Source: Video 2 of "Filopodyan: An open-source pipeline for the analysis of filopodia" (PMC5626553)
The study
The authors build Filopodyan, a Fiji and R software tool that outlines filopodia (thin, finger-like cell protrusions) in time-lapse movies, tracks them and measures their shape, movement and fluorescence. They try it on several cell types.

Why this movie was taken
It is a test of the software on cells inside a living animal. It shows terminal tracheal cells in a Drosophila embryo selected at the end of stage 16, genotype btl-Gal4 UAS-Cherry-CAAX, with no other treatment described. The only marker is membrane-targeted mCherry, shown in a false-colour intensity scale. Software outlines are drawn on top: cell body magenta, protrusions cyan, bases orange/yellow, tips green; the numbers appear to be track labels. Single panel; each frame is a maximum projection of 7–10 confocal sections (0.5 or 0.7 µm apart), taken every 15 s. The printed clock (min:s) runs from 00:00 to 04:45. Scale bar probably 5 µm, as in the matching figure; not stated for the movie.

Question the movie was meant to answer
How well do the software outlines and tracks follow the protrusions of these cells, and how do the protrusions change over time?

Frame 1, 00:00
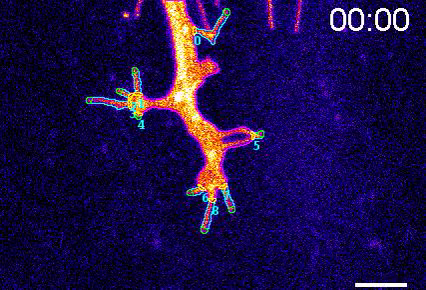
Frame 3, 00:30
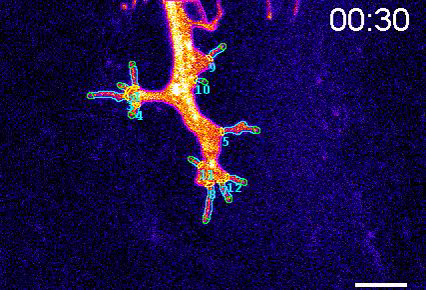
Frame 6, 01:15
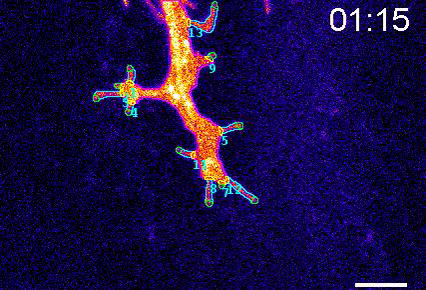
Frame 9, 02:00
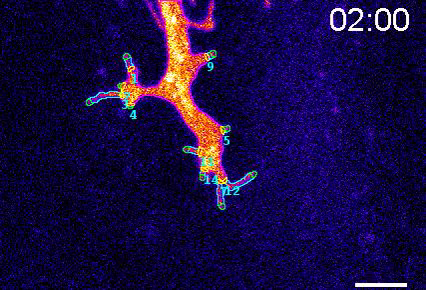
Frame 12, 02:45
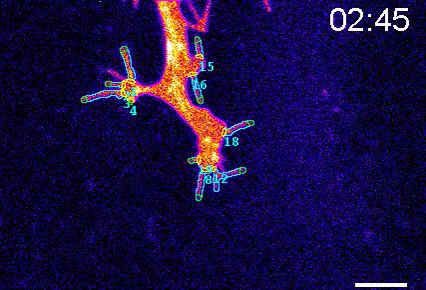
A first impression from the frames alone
One site twice turns paired processes into a single finger with a swelling. Seen: at 00:00-00:15 two thin limbs form a loop at site 5. By 00:30 there is one process with a swelling along it. Later 18 and 25 leave neighbouring points on the same shoulder, converge by 03:45-04:00, and by 04:15 read as one finger, again with a swelling. Inference: filopodia here may zipper side by side, and the swelling may mark the join or the excess membrane. This could combine two exploratory fingers into a thicker one, perhaps a step toward a branch. Retraction of one limb into the other, or overlap in the maximum projection, remains possible. Earlier notes treated the two events separately; their recurrence at one site is the new point.

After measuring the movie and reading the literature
Neighbouring cell fingers join up, then shrink
In one fly airway cell, two of two finger pairs seen on the same shoulder within five minutes came together and were replaced by one finger with a passing bulge, and neither finger stayed measurably thicker along its length.

Two tests that would settle this cannot be run: the z-slices are not available, and frames are 15 s apart. What follows rests on two events in one cell.

The first reader described the pixels well. The movie opens with two thin limbs on the shoulder of the tracheal branch, 1.0-1.3 µm apart, meeting in one distal stalk around a gap only slightly brighter than background. By the third frame there is one process with a bulge. Three minutes later filopodium 25 grows out beside 18; two strands share one outline at 04:00, and at 04:15 there is one finger with a small bump.

What happened to the second limb? In the loop the two limbs gave about 1150 units per pixel column. After joining, the proximal shaft gave 510-650, about one limb, and only the swelling, peaking at 1215, held as much as both. The main shaft of the cell stayed at 222-223, so bleaching or general focus loss does not explain the fall. The bulge lies where the upper limb was already thicker. The finger then withdrew and was gone by 02:15, against a branching step. In the second event signal rose to about 565 with two strands present, then fell to about 365 within 45 s. The surviving finger follows the lower path and 25's advance, so I infer that 18 retracted and its label moved across.

Against this reading, maximum projection does not add shafts stacked in depth, single-finger brightness varies up to three-fold, and the last event 2 value is in the upper part of its earlier range. Persistent bundling is therefore unlikely but not excluded; the mechanism is untested.

Joining is not confined to this cell. Video 3 shows two filopodia forming a tip-joined loop and then one kinked finger, and Video 1 shows one filopodium disappearing alongside another. These repeat the shape change only: a corrected measurement in Video 3 shows no gain over both partners and cannot separate one limb from two, and Video 1 shows no clean doubling.

The source paper treats looping, crossing and lateral movement as software problems; Fig. 2B, its one figure of this cell, shows the finger already single, and the supplement adds nothing tracheal. Tip-first, zipper-like merging is established in cultured fibroblasts (PMC7296148). What remains is a modest new case in an embryonic tracheal cell, not evidence that fingers combine into a thicker one or a branch.

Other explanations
1. Side-by-side zippering that persists as a double filopodium: about 20%. For: tip-first contact in event 1, gap narrowing, swelling of about two limbs' signal; the same shape sequence in Video 3. Against: proximal event 1 shaft at one limb's level; event 2 excess fades. Video 3 does not decide it: in a tight window the joined finger is 430-491 in frame 32 and 386-444 in frame 33, against 412-478 for the pair in frame 29, then 294-375 in frames 34-36; but frames 26-27, where this window holds mainly one limb, already read 363-425, so one and two limbs are not separable there.
2. Overlap at different depths without contact: about 10%. For: 7-10 sections maximum-projected. Against: both limbs share one distal stalk in two successive frames of event 1; for event 2 it is harder to exclude.
3. A thin sheet with a hole, the limbs being its rim: about 10%. For: interior 10-17 units above outside. Against: limb blur can give part of this, and the movie starts mid-event.
4. A step toward a branch: under 5%. Finger 5 had retracted within 1 min 45 s of joining; event 2 has only 30 s of follow-up. 0 of 1 assessable.
5. Software artefact: explains label continuity of '18', not the limbs, which are in the underlying pixels.

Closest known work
Nearest: PMC7296148 (opened at keyword passages). In spreading fibroblasts, actin bundles/filopodia drift, collide, touch at the tips and merge 'in a zipper-like manner' within seconds; the product then buckles and re-embeds. It credits Svitkina 2003 (not opened). Same: tip-first joining, short-lived product. Left as new: free-standing filopodia of an embryonic tracheal cell, and a swelling that fades.
PMC2910478 (opened at keyword passages): fusion of converging lateral filopodia in B16F1 melanoma, citing earlier reports of frequent collision and fusion. Differs: culture, lamellipodial.
PMC6795481 (opened at keyword passages): filopodia on tracheal tips invading flight muscle; the passage read does not mention joining.
PMC9068697 (opened): the merging keywords found nothing relevant.

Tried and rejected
My first Video 3 measure suggested a joined shaft brighter than both partners (717-980 against 450-610). This was wrong: the wide window included a neighbouring cell; a tight window removes the gain, so I withdraw Video 3 as evidence of conserved or doubled membrane.
Doubling of the main-movie shaft: found only in the event 1 swelling. Video 1: the joined shaft at x=60-80 is about 1490-1710 against 1218-1338 for finger 1 alone in frames 90-92, while nearer the base it falls slightly below the pair (about 1530-1720 against 1780-1880), so no clean doubling.
Filopodia 3 and 8 as references: 210-620 per line, too variable for counting fingers.
Privileged-site reading: two events within about 1 µm in one cell, with other close pairs nearby, is too few to test.

